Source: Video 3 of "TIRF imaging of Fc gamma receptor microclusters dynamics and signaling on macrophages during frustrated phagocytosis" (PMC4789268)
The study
The authors place mouse bone marrow derived macrophages on a glass-supported lipid bilayer that can carry anti-biotin IgG bound to a biotinylated lipid. They use total internal reflection fluorescence (TIRF) microscopy to study Fcγ receptors, which bind IgG, and their signalling at the cell surface facing the glass.

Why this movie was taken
It is the control in which the bilayer carries no IgG; a companion movie shows cells on a bilayer with IgG. The macrophage is labelled with DiI, a fluorescent membrane dye, shown in grey in a single panel. TIRF selectively excites dye within about 200 nm of the glass, so the signal comes mainly from membrane close to the bilayer. The printed clock runs from 00:00:00 to 00:02:30 over 31 frames, about 5 s apart. The methods say imaging generally began 3 min after cells were added, so clock zero may not be the moment of landing. Scale bar 10 µm.

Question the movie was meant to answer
How does a macrophage behave on the bilayer surface when no IgG is present?

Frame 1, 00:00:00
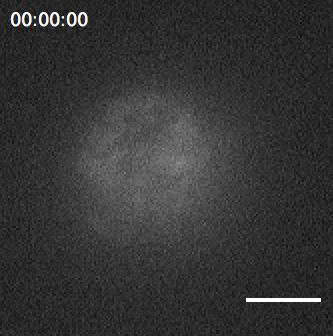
A macrophage reads a surface through its receptors. Fcγ receptors in its plasma membrane bind the Fc part of IgG, and in other work clustering of bound receptors leads Src-family kinases to phosphorylate their ITAMs, recruits Syk and drives actin-based spreading, the flat equivalent of a phagocytic cup. Here that ligand is missing. The fluid lipid bilayer offers few obvious footholds, and the cell's bulky glycocalyx probably helps hold the two membranes apart. The experiment therefore asks what contact the macrophage makes without Fcγ receptor engagement, through weak nonspecific adhesion or its own spontaneous protrusions.

At clock zero the macrophage rests over the bilayer without a clear, tight footprint. DiI in its membrane gives only a faint, roughly round haze about 20 µm across that fades gradually at the margin, with no crisp edge, lamellipodium or bright contact points. Because evanescent excitation falls off steeply with height, this suggests that most of the lower membrane lies far from the glass, and part of the haze may be out-of-focus light from membrane higher up. Slightly brighter broad patches, one right of the cell centre and one near its left side, may be membrane dipping closer, but one frame cannot separate that from folds or uneven dye.

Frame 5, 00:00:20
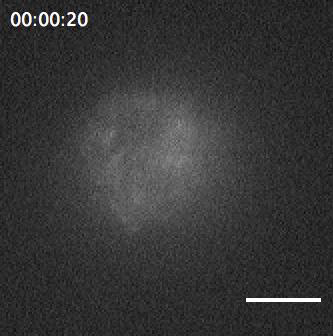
The macrophage keeps remodelling its lower surface but does not convert that activity into spreading. Over 20 s the DiI haze stays about as wide and dim as before, with no advancing rim. Two faint DiI-rich patches, each about 1 µm long and about 3 µm apart, show 3–5 µm inside the left margin at 5–10 s. The lower one largely fades by 15 s, while the upper one is sharpest then and persists, less compact, at 20 s. Because they lie under the body and not at its edge, they are probably small folds or protrusions of the lower membrane dipping toward the bilayer, though DiI-loaded vesicles just inside the membrane would look similar.

Meanwhile the lower left flank draws inward by 1–2 µm and the lower margin narrows to a blunt point, so the cell is reshaping rather than gaining area. The broad patch right of centre persists throughout with small internal shifts, so it is not camera noise, but closeness to the glass, extra folded membrane and uneven illumination remain indistinguishable. Without IgG to bind, any such touch has no Fcγ receptor link to hold or amplify it.

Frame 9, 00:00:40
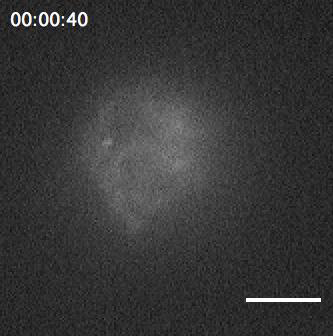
The macrophage keeps probing at one site, but the touch does not grow into adhesion. The small patch inside its upper left margin stays within about 1 µm of the same place: it is elongated at 20–25 s, blurs at 30 s, then tightens by 40 s into a spot about 1 µm across, its brightest form so far. A fold of the lower membrane rising and then dipping again, with its tip now closer to the bilayer, would explain this. A DiI-loaded vesicle moving up and down just inside the membrane fits equally well. If it is a contact, membrane around it has not been drawn down to the glass.

Elsewhere the cell goes on reshaping without spreading. The lower right flank and right margin draw in by about 1 µm, mostly by 30–35 s, while the upper margin moves outward by a little under 1 µm, so the haze creeps upward at nearly constant area. This is probably cortical contraction on one side balanced by protrusion on the other. The blunt lower point persists. Forty seconds in, there is still no spreading rim, consistent with a surface that offers no Fcγ receptor ligand.

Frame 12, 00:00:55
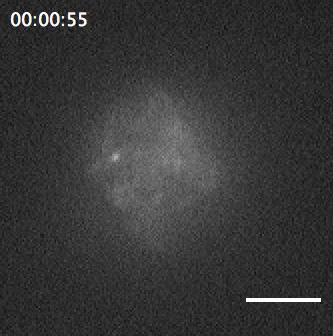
The macrophage makes brief touches and lets them go, while its loosely held body keeps changing shape. The compact spot near its left margin stretches into an uneven streak at 45 s, is too diffuse to pick out at 50 s, and at 55 s a spot brighter than any before sits about 2 µm from the 40 s position. This could be a fold touching down anew or a vesicle moving along and toward the membrane. Meanwhile the blunt lower tip brightens at 45–50 s, then loses its spot by 55 s, as expected of a protrusion that dips toward the bilayer and lifts again without being captured.

The upper right flank draws in and the lower right bulges, making the outline more diamond-shaped. The haze also shifts a micrometre or two in the spot's direction, so the whole cell may be slipping, probably through cortical actomyosin activity with little anchorage. It still gains no obvious area and forms no spreading rim.

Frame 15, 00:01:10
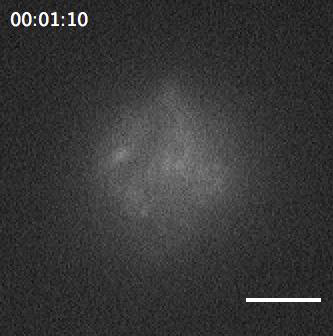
The macrophage slides sideways across the bilayer while one DiI-rich spot barely moves. Between 55 and 70 s the haze shifts about 1.5 µm to the right: the left margin retreats about 1 µm as the right margin advances by a similar amount, and the upper tip goes the same way. This continues the rightward drift that began after 40 s, so the loosely held cell is translating, not just changing outline. Cortical actomyosin pulling against weak, easily broken contacts would explain it, though drag from moving medium is also possible.

The spot inside the left margin stays bright at 60 s, lengthening into a ridge of about 1 µm. Its contrast halves by 65 s and it is a broader smear at 70 s, so its closest approach lasted roughly 10 s, yet it stays within about 1 µm of where it appeared. A membrane fold partly lifting off or a tubular endosome both remain possible. A faint small spot shows by the lower left flank at 70 s. With no IgG for Fcγ receptors to bind, nothing visibly draws neighbouring membrane down, and no spreading rim forms.

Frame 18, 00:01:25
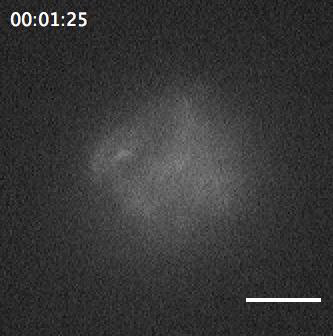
The macrophage finishes its sideways slide and then pushes a local protrusion back toward the side it left. The haze drifts another 0.7 µm or so to the right by 80 s, making about 3 µm since 40 s. The left margin then advances about 1 µm by 85 s into a blunt lobe, set off by a shallow notch along the lower left flank, while the right margin stays put. The upper tip shifts 1–2 µm right and inward, and the upper left flank has drawn in. Local actin assembly with cortical contraction elsewhere probably drives this.

Within the lobe, the DiI smear nearly dissolves at 75 s, returns as a broad patch at 80 s, and by 85 s is a thin streak a little over 1 µm long, again within about 1 µm of where the spot shone at 55–60 s. The broad patch right of centre has likewise stayed put while the outline slid past it. Either scattered contacts hold the lower membrane to the bilayer as the body shifts above them, or uneven illumination favours those places. The lobe itself stays dim and soft-edged, so it has probably advanced above the bilayer rather than adhering to it, with no sign of spreading around the rest of the cell.

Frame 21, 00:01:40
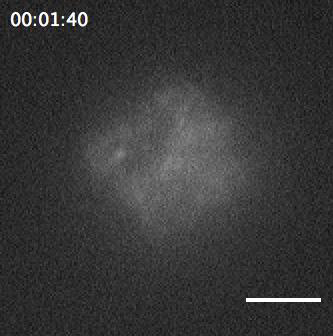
The macrophage pushes out at two places, the left lobe and the upper right flank, yet still does not build adhesion around its close approach. The lobe advances up to about another micrometre and the upper right flank about 1.5 µm, while the lower margin draws in by a little under 1 µm and narrows. The haze covers roughly 5–10% more area at 95–100 s than at 85 s, a small gain with no crisp rim, so protrusion clearly continues without IgG but does not become spreading.

The DiI-rich structure in the lobe stays within about 1 µm of one place for 15 s, changing from a streak to a small curved hook at 90 s, a steeper streak at 95 s and a round spot under 1 µm across at 100 s. A curling fold pulling back to its tip would do this, but so would a tubular endosome rounding up. A second spot flares near the cell centre at 95 s, where a fainter point had shown before, and fades by 100 s. The region between lobe and cell centre is now about 30% dimmer than at 55–60 s. Membrane there may have arched away from the bilayer, or the brighter body may simply have slid off it.

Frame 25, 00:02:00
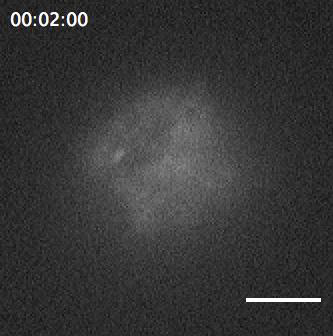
The macrophage slips back about 1 µm toward its left lobe, still without spreading. Its right margin retreats just over 1 µm, the upper left flank fills out by about 1 µm between lobe and upper tip, and the lower point moves about 2 µm left. The lobe's own edge barely moves, so the far side is being drawn in toward it. This probably reflects cortical contraction over weak anchorage, and the small area gained by 95–100 s is not extended. The dim band beside the lobe persists.

One DiI-rich structure meanwhile stays near the bilayer. It smears out at 105–110 s, sharpens into a thin streak at 115 s and is a short, thick rod about 1 µm long at 120 s, all within about 1 µm of the same place. It is continuous here since about 80–85 s, and the bright spot of 55–60 s lay at the same point, so this site outlasts the quick touches and does not ride with the outline. A flexing fold held at the bilayer or a tubular endosome remains possible. Its long axis usually runs along the same diagonal as the finer grain of the whole footprint, so some of its elongation may be optical, and adhesion does not spread from it.

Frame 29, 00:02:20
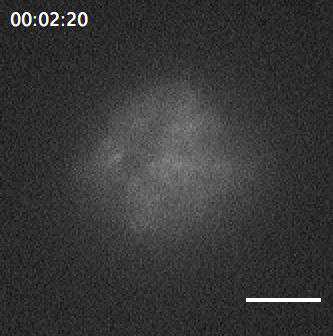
The macrophage keeps a DiI-rich structure near the bilayer in its left lobe, continuous for about 55 s, yet neighbouring membrane still does not follow it down. The structure stays within about 1 µm of the same place, shortening from a rod to a spot at 125 s, blurring at 130 s, sharpening at 135 s and dimming to a short streak at 140 s. Such fluctuation without travel suggests something loosely tethered that varies in height, either a flexing fold touching the bilayer or an endosome held near it. Persistence alone therefore does not show adhesion.

Meanwhile the right margin pushes back out by roughly 1 µm, undoing much of its recent retreat. The lower tip extends a little under 1 µm into a narrow point by 125–135 s, then blunts by 140 s, as the upper tip shifts 1–2 µm left. The dim band beside the lobe brightens slightly in its upper part but stays dim toward the notch in the lower left flank, so any arching of the membrane there is partly relaxing. These small advances and withdrawals trade off against one another, as expected of cortical activity over weak anchorage, and still no spreading rim forms.

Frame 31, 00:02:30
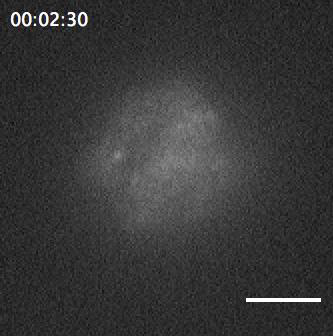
The macrophage ends the movie active but without visible spreading on the bilayer. The DiI-rich structure in its left lobe is a short rod at 145 s, then rounds into a bright spot under 1 µm across at 150 s, still in the same place. This repeated change of shape at a fixed site fits a flexing fold held at the bilayer or a nearby endosome, and the movie cannot decide between them.

Around it, the upper margin advances about 0.5 µm and the upper right fills into a faint shoulder, while the lower margin draws in by a similar amount, probably more cortical remodelling. The dim band beside the lobe is now fainter in contrast, about as bright as the lobe, though still well below the cell centre.

After 2.5 min the haze lies about 2 µm from where it began and covers only about 5–10% more area. Its edge is as soft as at the start, so the cell's own protrusions have produced no broad, tight footprint, as expected without IgG to engage Fcγ receptors. The companion cell on IgG instead shows crisp, thin DiI-bright arcs at advancing edges, across about 30–37 µm. That contrast supports the reading, but it is one cell on each surface.

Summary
A macrophage extends and retracts actin-driven protrusions on its own, but to spread it needs receptors that hold membrane against a surface. In other work, Fcγ receptors bound to IgG do this through Src-family kinases and Syk. Here that ligand is absent. At 0 s the cell gives a faint, soft-edged DiI haze about 20 µm across, suggesting that most of its lower membrane sits far from the glass. By 20–40 s its lower left, then lower right flank has drawn in, the lower margin narrows to a point, and a small DiI-rich spot sits inside the left margin. From about 40 to 80 s the whole haze slides about 3 µm to the right. A spot brightens at 55–60 s and halves in contrast by 65 s. A blunt left lobe advances from 80 s, followed by the upper right flank, and the haze gains a little area. By 120 s the right margin has drawn in and the cell slips back about 1 µm. From about 80–85 s to 150 s a DiI-rich structure stays within about 1 µm of one place, where the 55–60 s spot had been, switching between streak, rod and spot. A dim band beside it is clearest from about 80 to 120 s and partly refills. The haze ends only about 5–10% larger, probably through cortical actomyosin activity over weak anchorage.

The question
Without IgG, this macrophage stays loosely apposed to the bilayer: it slides, reshapes and makes small local approaches, but forms no broad, tight footprint and no spreading rim. The 0 s and 150 s frames show this best, since the haze is similarly dim, soft-edged and wide in both. The frames at 40, 85 and 120 s show that close approaches stay confined to about 1 µm and do not recruit neighbouring membrane. The companion cell on IgG looks quite different, with crisp, thin DiI-bright arcs at its edges and a span of roughly 30–37 µm, which supports blaming the missing IgG. The movie answers clearly how this cell behaved, but only partly how macrophages behave in general: it is one cell per surface for 2.5 min, probably not from landing.

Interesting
The DiI-rich structure keeps nearly one position over the bilayer from 55 s, with a near-loss at about 75 s, while the outline slides by about 2 µm. It could be a membrane fold held at the bilayer or an endosome lodged close to it. I am confident of its fixed position, but not of its identity. Its streaks usually lie along the diagonal grain of the whole footprint, so their shape may be partly optical. Two-colour TIRF with preloaded dextran and an actin reporter should help separate these.

The fainter grain and the bright patch right of centre also stay put while the outline moves about 3 µm. Scattered contacts may hold the lower membrane as the body shifts above, or uneven TIRF illumination may mark fixed places. I am sure of the fixity and unsure of the cause. Rotating the illumination azimuth, or interference reflection microscopy, would separate them and also measure the gap at the dim band.

The slide to the right and the later slip back suggest weak anchorage. I am confident of the movement, but the driver is a guess, and drag from medium is possible. Blebbistatin or latrunculin should reduce it if actomyosin is responsible, and enzymatic glycocalyx trimming would test whether that coat limits contact.

